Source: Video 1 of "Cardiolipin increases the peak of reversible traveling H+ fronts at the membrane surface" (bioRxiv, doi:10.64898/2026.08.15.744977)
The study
The authors make giant planar phospholipid membranes supported on glass, either pure phosphatidylcholine (PC) or PC enriched with 20% cardiolipin, a lipid of the inner mitochondrial membrane. They image surface pH and test what the lipids do to it. There are no cells.

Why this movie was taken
The file is captioned only "video1". It most likely belongs to the experiment in which the pH of the whole bath is changed: a small drop of concentrated HCl is put on the bathing solution (starting near pH 9.2) and gently mixed; in a second step NaOH may be added. Which lipid mix is shown, and whether one or both steps are included, is not stated. Green is fluorescein-DHPE, a pH probe grafted to the membrane; it is dimmer when the surface is more acidic. Single panel, seen from above. No clock or scale bar is printed; a related figure uses a 240 x 240 µm field and 125 ms steps, but this is not confirmed for the movie.

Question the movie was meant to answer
How does the membrane surface pH respond, in space and time, when the pH of the bath is changed?

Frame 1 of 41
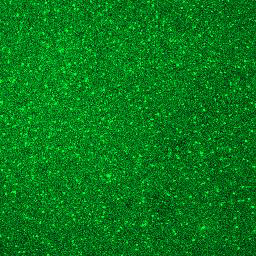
The film shows a lipid bilayer lying on glass, with a thin water layer probably beneath it and the bath above. Its phosphatidylcholine headgroups are zwitterionic; if this is the cardiolipin mix, that lipid's phosphates add negative charge, which draws in protons and can make the surface more acidic than the bath. Fluorescein-DHPE reports this interface because its dye sits at the headgroups. When a proton binds, the dye loses its strongly fluorescent dianion form, so the membrane dims. A lipid-anchored fluorescein in other work makes this step at about pH 6.2 (PMC5727509), so at a bath pH of about 9 most of the probe should be deprotonated and a small acid addition may barely register.

The experiment probably asks how added acid reaches this surface: everywhere at once, as a front, or in patches, and whether base reverses it.

For now, the membrane is fluorescent across the whole field with no sharp-edged dark domain, as expected for a continuous bilayer in its alkaline starting state, although one uncalibrated frame cannot give a pH. The shallow fall in signal toward one side and the corners is more likely uneven illumination than a pH gradient. The finest grain is largely detector noise; many of the small brighter points may be unfused vesicles or lipid aggregates.

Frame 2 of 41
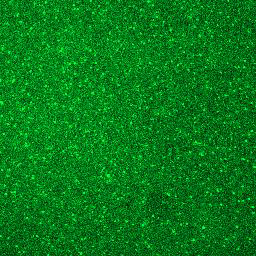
The membrane surface holds its starting state: fluorescein-DHPE stays about equally bright across the bilayer, with no front, patch or overall dimming beyond frame-to-frame flicker. Either acid has not yet reached this stretch of membrane, or the pH has shifted too little, and too far above the probe's pKa, to protonate much of the dye. The frames cannot separate these. The steady signal also argues against rapid bleaching, which gives a usable baseline for judging later dimming.

The finest grain rearranges between the frames, as noise would, but at the scale of small spots more than half of the pattern repeats in the same places, together with the broad shading. Many bright points are therefore real and immobile over this interval, consistent with adhering vesicles or lipid aggregates, although fixed unevenness in the optics could add some. Individual probe lipids are probably diffusing within the bilayer, but exchange among identical neighbours leaves no visible trace.

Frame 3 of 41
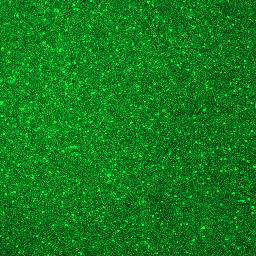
The membrane surface still shows no resolvable pH response. Fluorescein-DHPE keeps the same average brightness and broad shading, and no dim patch or front enters from any side. The dye at the headgroups therefore remains in about the same protonation balance as before. If acid has already been added, either it has not reached this stretch of bilayer or it has not brought the surface close enough to the probe's pKa to show above the noise.

A short row of bright points stands out a little more clearly, with another near one edge. Both are already present in the two earlier frames at the same places, so they are fixed features and not something passing by. Neither has a dimmed or brightened surround, so they do not look like local proton uptake or release; lipid left on the bilayer or marks on the glass are reasonable guesses. The supported bilayer itself is not visibly shifting.

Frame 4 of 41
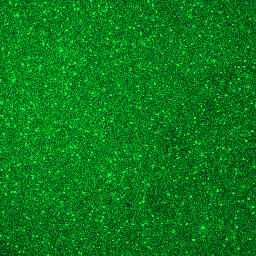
The membrane surface keeps its protonation balance for another interval: fluorescein-DHPE holds its average brightness and broad shading, with no dim patch or front beyond the usual flicker. Either acid has not reached this stretch of bilayer, or the surface is still too far above the probe's pKa for its arrival to show.

The short rows of bright points are less conspicuous than one frame ago but remain where they were, and their change is about what noise would produce. They are therefore lasting features of the membrane or its support, and their flicker says nothing about mixing in the bath. The many other fixed points also stay in place, as expected for vesicles or aggregates stuck to the supported membrane, so the same area remains in view and in focus.

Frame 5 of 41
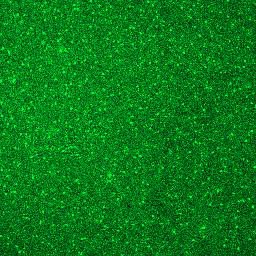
The membrane surface still shows no measurable proton uptake: fluorescein-DHPE keeps its average brightness and broad shading, and no dim front or patch spreads into view. The alkaline baseline therefore appears to hold, with the usual caveat that a shift well above the probe's pKa would go unseen.

The row of bright points seen before looks more striking in this frame, as short streaks with thin dark gaps, but it occupies the same stretch of bilayer as in every earlier frame. The membrane around it is unchanged, so local acidification is a poor explanation; protons would be expected to dim a smooth patch rather than draw fine stripes. Noise or compression sharpening a fixed string of lipid deposits explains the brief emphasis better than debris carried past in the bath.

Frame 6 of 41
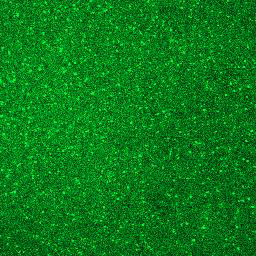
The membrane surface still takes up no measurable protons. Fluorescein-DHPE keeps its average brightness and broad shading across the bilayer, and the small differences are no larger than the usual flicker. The headgroup dye probably remains mostly deprotonated in an alkaline bath, so this interval extends the baseline without showing whether acid has been added.

The row of bright points returns to its ordinary contrast in the same place, consistent with fixed material and not with a passing object. A broader bright spot below the middle of the bilayer behaves differently: it fades clearly between these two frames. It may be a loosely attached labelled vesicle moving out of focus; the membrane around it does not dim, so a local pH change is unlikely.

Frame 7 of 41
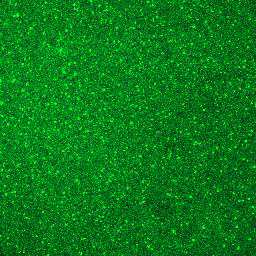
The membrane surface did not visibly change its protonation over this interval: fluorescein-DHPE keeps its average brightness and broad shading, with no dim front or spreading patch. Proton exchange with groups of near-neutral pKa takes about a millisecond or less (PMC9953355), and buffer, if present, speeds it further. The dye itself is therefore unlikely to be holding back a response. More likely, the pH beside the headgroups has not yet moved into the probe's sensitive range, either because acid has not arrived or because the shift is still too alkaline to register.

A loose, ring-like group of bright speckles stands out on the brighter side of the bilayer. The same points are present at the same places in the earlier frames, so this is a chance arrangement of fixed deposits, or lipid stuck in a broken ring, that noise happens to emphasise now. The surrounding membrane neither dims nor brightens, giving no sign of a local pH change.

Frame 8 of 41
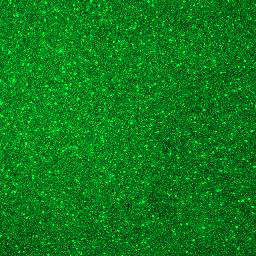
The membrane surface keeps its alkaline baseline: fluorescein-DHPE shows no overall dimming, front or spreading patch beyond the usual flicker, so the headgroup dye has gained no measurable share of protons. If acid has already been placed on the bath, such a lag would not be surprising. Even fast-diffusing protons would need minutes to cross millimetres of still water, and buffer would slow them further, so arrival probably depends on mixing rather than on anything the lipids do.

The ring-like group of points is less eye-catching but still in place, and the short, broken arc that now draws the eye is the same fixed row seen several frames earlier. These arrangements come and go to the eye because noise changes their contrast, while the material itself stays put; they say nothing about surface pH.

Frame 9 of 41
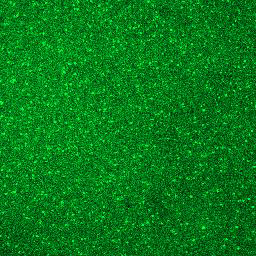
The membrane surface did not visibly change its protonation: fluorescein-DHPE keeps its average brightness and broad shading, and no dim region grows or advances across the bilayer. The baseline therefore continues, and the frames still cannot show whether acid is absent, has not yet been mixed down to the surface, or has left it too alkaline for the probe to respond.

A very small dark spot in the lower part of the bilayer has been present since the start, with about two thirds of the signal around it. It neither widens nor deepens, whereas protons arriving from the bath should spread well beyond such a spot. A tiny bilayer defect, a bit of unlabelled material on the glass or dirt in the optics is a more likely guess than local acidification. The arc of bright points also keeps its place.

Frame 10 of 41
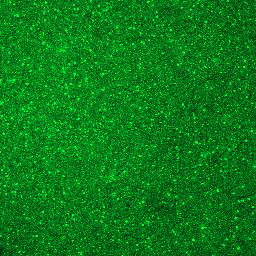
The membrane surface again shows no measurable proton uptake: fluorescein-DHPE keeps its average brightness and broad shading, and the small differences are spread through the speckle instead of forming a dim patch or an advancing edge. The headgroup dye therefore probably stays mostly deprotonated, and the baseline continues without revealing whether acid has been added.

The tiny dark spot in the lower part of the bilayer stays as dark relative to its surroundings as before and has not widened, which further weakens local acidification as its cause. The short, faint streak near one edge is one of the fixed rows of points already present, and the membrane beside it shows no spreading pH change. Most bright points keep their positions, consistent with stuck vesicles or aggregates on a supported bilayer that is not visibly shifting.

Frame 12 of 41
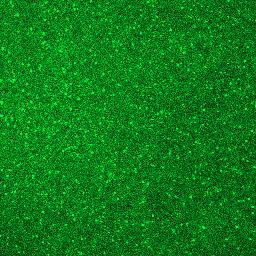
The membrane surface did not visibly change its protonation over these two frame steps. Fluorescein-DHPE keeps its average brightness and broad shading, and the small local differences reshuffle from frame to frame instead of building in one direction, as a front or a gradual acidification would. The headgroup dye probably stays mostly deprotonated, so the alkaline baseline continues, still without showing whether acid has been added.

The broad bright spot below the middle of the bilayer has crept about 2 µm from its starting place, if the 240 µm field applies, and is blurrier and about half as bright at its peak. Because the fixed points around it have not moved, it is probably a labelled vesicle or lipid clump only loosely held to the surface and drifting in the bath. A vaguely darker area in the lower part of the bilayer persists without deepening or spreading; slightly uneven labelling or illumination explains it better than protons arriving from the bath.

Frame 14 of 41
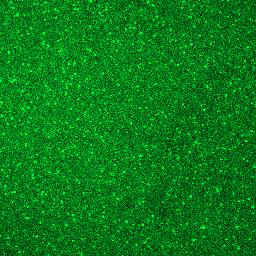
The membrane surface still shows no measurable proton uptake. Fluorescein-DHPE keeps its average brightness and broad shading through these two steps, and the stretch of bilayer that differs most only reshuffles its speckle, with no dimming that carries on from one frame to the next. The headgroup dye therefore probably remains mostly deprotonated. The long flat baseline, with a mean that has risen by only about half a percent, also suggests that bleaching is slow, so a later, faster loss of signal would be hard to blame on it.

The loosely held bright spot below the middle of the bilayer is plain in one frame and lost in the speckle the next, and it has crept a little farther. It probably wobbles in and out of focus as it drifts. The membrane around it does not dim, so this is not a sign of local acidification. The vaguely darker lower area neither deepens nor spreads, in keeping with uneven labelling or illumination.

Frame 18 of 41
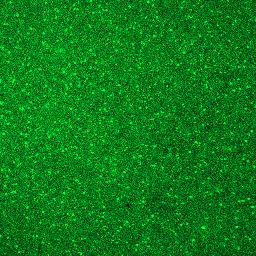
The membrane surface did not visibly change its protonation over these four steps. Fluorescein-DHPE keeps its average brightness and broad shading, and local differences rise and fall between neighbouring frames instead of accumulating as a slow acidification would. The surface has therefore not yet come close enough to the probe's pKa to register, whether or not acid is already in the bath.

The loosely held spot below the middle of the bilayer keeps creeping and becomes more compact, so liquid or lipid next to the surface is probably moving slowly even though the bilayer's fixed points are not. The tiny dark spot in the lower part of the bilayer stays in the same place and small, and its surroundings do not dim, which does not fit protons spreading along the surface. In fluid PC bilayers, small open holes usually tend to reseal because exposed lipid edges cost energy, so a particle on the glass that excludes labelled lipid, or dirt in the optics, is a better guess than a bare pore.

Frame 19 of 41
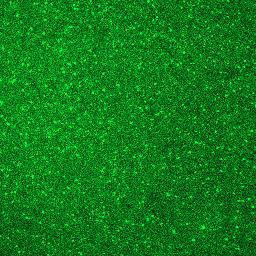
The membrane surface did not visibly change its protonation. Fluorescein-DHPE keeps its broad shading, and even the stretch of bilayer that differs most mainly reshuffles its speckle, without a dim patch or an edge moving across it. The dye at the headgroups therefore probably stays mostly deprotonated, and nearly halfway through the film there is still no sign of acid reaching its sensitive range.

The tiny dark spot in the lower part of the bilayer looks vaguer but is still clearly darker than its surroundings, within the scatter seen from the start, so a fixed particle or dirt remains the better guess. The short bright streaks near one edge keep their places, as they have throughout. They are probably stuck lipid material or marks on the support, and the membrane around them shows no spreading pH change.

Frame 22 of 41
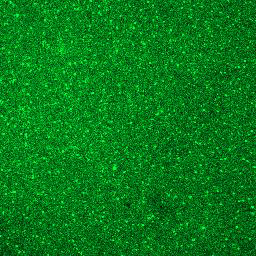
The membrane surface did not visibly change its protonation over these three steps. Fluorescein-DHPE keeps its average brightness and broad shading, and the small differences reshuffle within the speckle without building into a dim patch, a front or a uniform fall. Just past the middle of the film, the headgroup dye probably remains mostly deprotonated, and the frames still cannot show whether acid has been added.

The loosely held spot below the middle of the bilayer has become compact and brighter and has crept on by another few micrometres, at roughly 4 µm/s averaged over the film so far if the unconfirmed scale and 125 ms steps apply. A labelled vesicle or lipid clump drifting back into focus next to the membrane fits this well. It shows that liquid near the surface may already be moving slowly, but not that acid has been added, because the membrane around it is unchanged. The tiny dark spot in the lower part of the bilayer has not widened, as a source of spreading protons should.

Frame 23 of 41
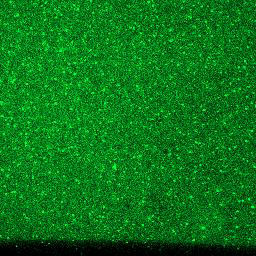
The membrane makes its first clear change: along its lower margin, fluorescein-DHPE goes almost dark within one frame step, while the rest of the bilayer keeps its brightness. The likeliest cause is acid reaching the surface and protonating the headgroup dye. If so, the pH there has fallen well below the probe's pKa, far more than the barely registering response I first suggested. Brighter spots elsewhere hold their places, so the field has not slid off the edge of the membrane.

The nearly straight, slightly tilted boundary could be an acid front crossing the surface. However, if the image is built line by line, a sudden, nearly field-wide drop during the last lines would look similar, so its shape alone cannot give a speed or direction. Local loss of the bilayer, defocus caused by the added drop or an interruption of illumination also remains possible; the next frames should help separate these.

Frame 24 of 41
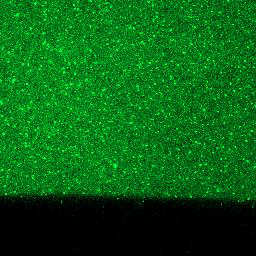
The membrane surface is being switched off by an advancing front: the dark zone has spread inward across more than another sixth of the field, with nearly the same slight tilt, while fluorescein-DHPE ahead of it stays bright. A sudden field-wide drop caught late in a line-by-line scan now looks unlikely, because it should have darkened this frame from its first line. If the 240 µm field and 125 ms steps apply, the edge moves about 42 µm in the step, or roughly 340 µm/s; line-by-line readout, if used, would shift that estimate by perhaps a fifth.

Acid swept along by mixing probably protonates the headgroup dye as it passes. The narrow edge, about 10 µm, is sharper than free proton diffusion would usually leave, so bath flow or titration of buffer and dye probably keeps it steep. At this speed each point of membrane would go dark in about 30 ms. The frames cannot separate travel through the bath from travel along the lipids. A bright, vesicle-like spot ahead of the front hardly moves, and no bright lipid rim gathers at the edge, which weakens peeling, but bilayer loss or a passing air–water boundary remains possible until signal returns.

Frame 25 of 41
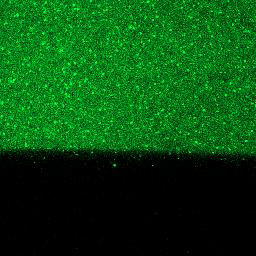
The front keeps switching off the membrane surface at the same pace: the dark zone advances by the same distance as in the previous step, slightly more than a sixth of the field, so it now covers roughly two fifths of it. Its tilt and narrow edge barely change. A front spreading by free diffusion would usually broaden, so carriage by bath flow, or buffer and dye taking up protons at the edge, still fits better. Two steps are too few to rule out the slowing expected of diffusion.

The bright spot that lay ahead of the front has now been overrun, yet it stays in place and keeps about half its brightness while the bilayer around it is almost dark. Illumination therefore still reaches that spot, and whatever passed did not sweep it away, which weakens a blocked beam or wholesale peeling. It may be a stuck vesicle or lipid aggregate whose inner dye is shielded from protons for a moment, or simply one carrying more dye. Loss of the bilayer alone remains possible.

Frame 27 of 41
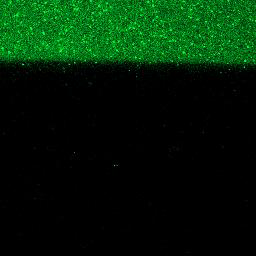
The membrane surface keeps losing its fluorescein-DHPE signal at a steady pace: in each of these two steps the front covers slightly more than a sixth of the field, leaving roughly the last quarter bright. A freely diffusing front should slow as it goes, so near-constant speed now favours acid carried by bath flow more strongly, although an air–water boundary or bilayer loss could also travel steadily. The membrane ahead shows no gradual dimming, so no proton wave is seen running along the lipids before the main front; a small one could be hidden by the alkaline start. Behind the edge, a thin dim fringe gives way to darkness, consistent with nearly complete protonation.

The overrun bright spot stays in place but fades to a faint trace. Protons may be leaking into a stuck vesicle and reaching shielded dye. I leaned too heavily on this spot as proof of continuing illumination, because compression could prolong so weak a remnant.

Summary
The system is a supported lipid bilayer whose headgroup-level fluorescein-DHPE dims when it binds protons. From frames 1 to 22 (about 2.6 s, if the unconfirmed 125 ms step applies), the membrane kept a steady, broadly shaded signal, its mean rising by only about half a percent, consistent with a mostly deprotonated probe and little bleaching. Several hundred small bright points stayed fixed, while one loosely held bright spot crept about 10 µm. In frame 23 the membrane went almost dark along its lower margin. A straight, slightly tilted front then crossed the surface at constant pace, taking 17 to 18% of the field per step: about two fifths was dark at frame 25, three quarters at frame 27 and over nine tenths at frame 28. With a 240 µm field, that is roughly 340 µm/s. By frame 29 the whole field was dark, and it stayed so to frame 41 with no recovery; a few tiny remnants faded. The most likely cause is acid carried by bath flow, protonating the probe as it passes.

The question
Largely. When bath pH probably fell, the surface responded as a sharp travelling front, neither uniformly nor in patches, and then stayed dark. Frames 23 to 29 show it, against the flat baseline of frames 1 to 22. At the measured speed and edge width (about 10 µm), each point of membrane would switch in about 30 ms, and the constant speed favours flow over free diffusion. This film contains no base step. The paper's video2 shows the same field, recognisable by its fixed marks, starting dark and becoming bright behind a curved front that comes from another side and, per frame, moves about twice as fast. If it follows this film, as its number suggests, the bilayer survived and the dimming was reversible, as protonation should be. Fronts differing in direction and speed on the same patch also point to bath mixing instead of a fixed property of the lipids. The frames do not establish the pH reached, the moment of acid addition, the lipid mix, or whether some protons travelled along the lipids.

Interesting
1. The front stays narrow from frame 23 to frame 28, and the membrane more than about 20 µm ahead keeps 99 to 100% of its signal. Flow, or buffer and dye binding protons, may keep it steep; an alkaline start could hide a small forerunner. The sharpness is clear, the cause is not. Vary buffer and flow, and add an inert bath dye to mark the liquid.

2. The membrane falls below about 1% of its starting signal. Fluorescein's monoanion is reported to keep about 6% and the neutral form under 1% (PMC10934543), so the surface may have become acidic enough to form the neutral or cationic dye. A subtracted or clipped camera background could also do this. Confidence is low to moderate. Use raw intensities, a pH calibration and a pH-insensitive lipid dye.

3. One bright spot drifted slowly before the front arrived, blurred and then sharpened, partly in the direction the front later took. It kept about half its brightness just after being overrun and about a tenth two frames later. A vesicle might briefly shield its inner dye from protons, but extra dye or compression could explain it. Confidence is low. Compare uncompressed data from many spots, with and without a proton carrier such as nigericin (with potassium).

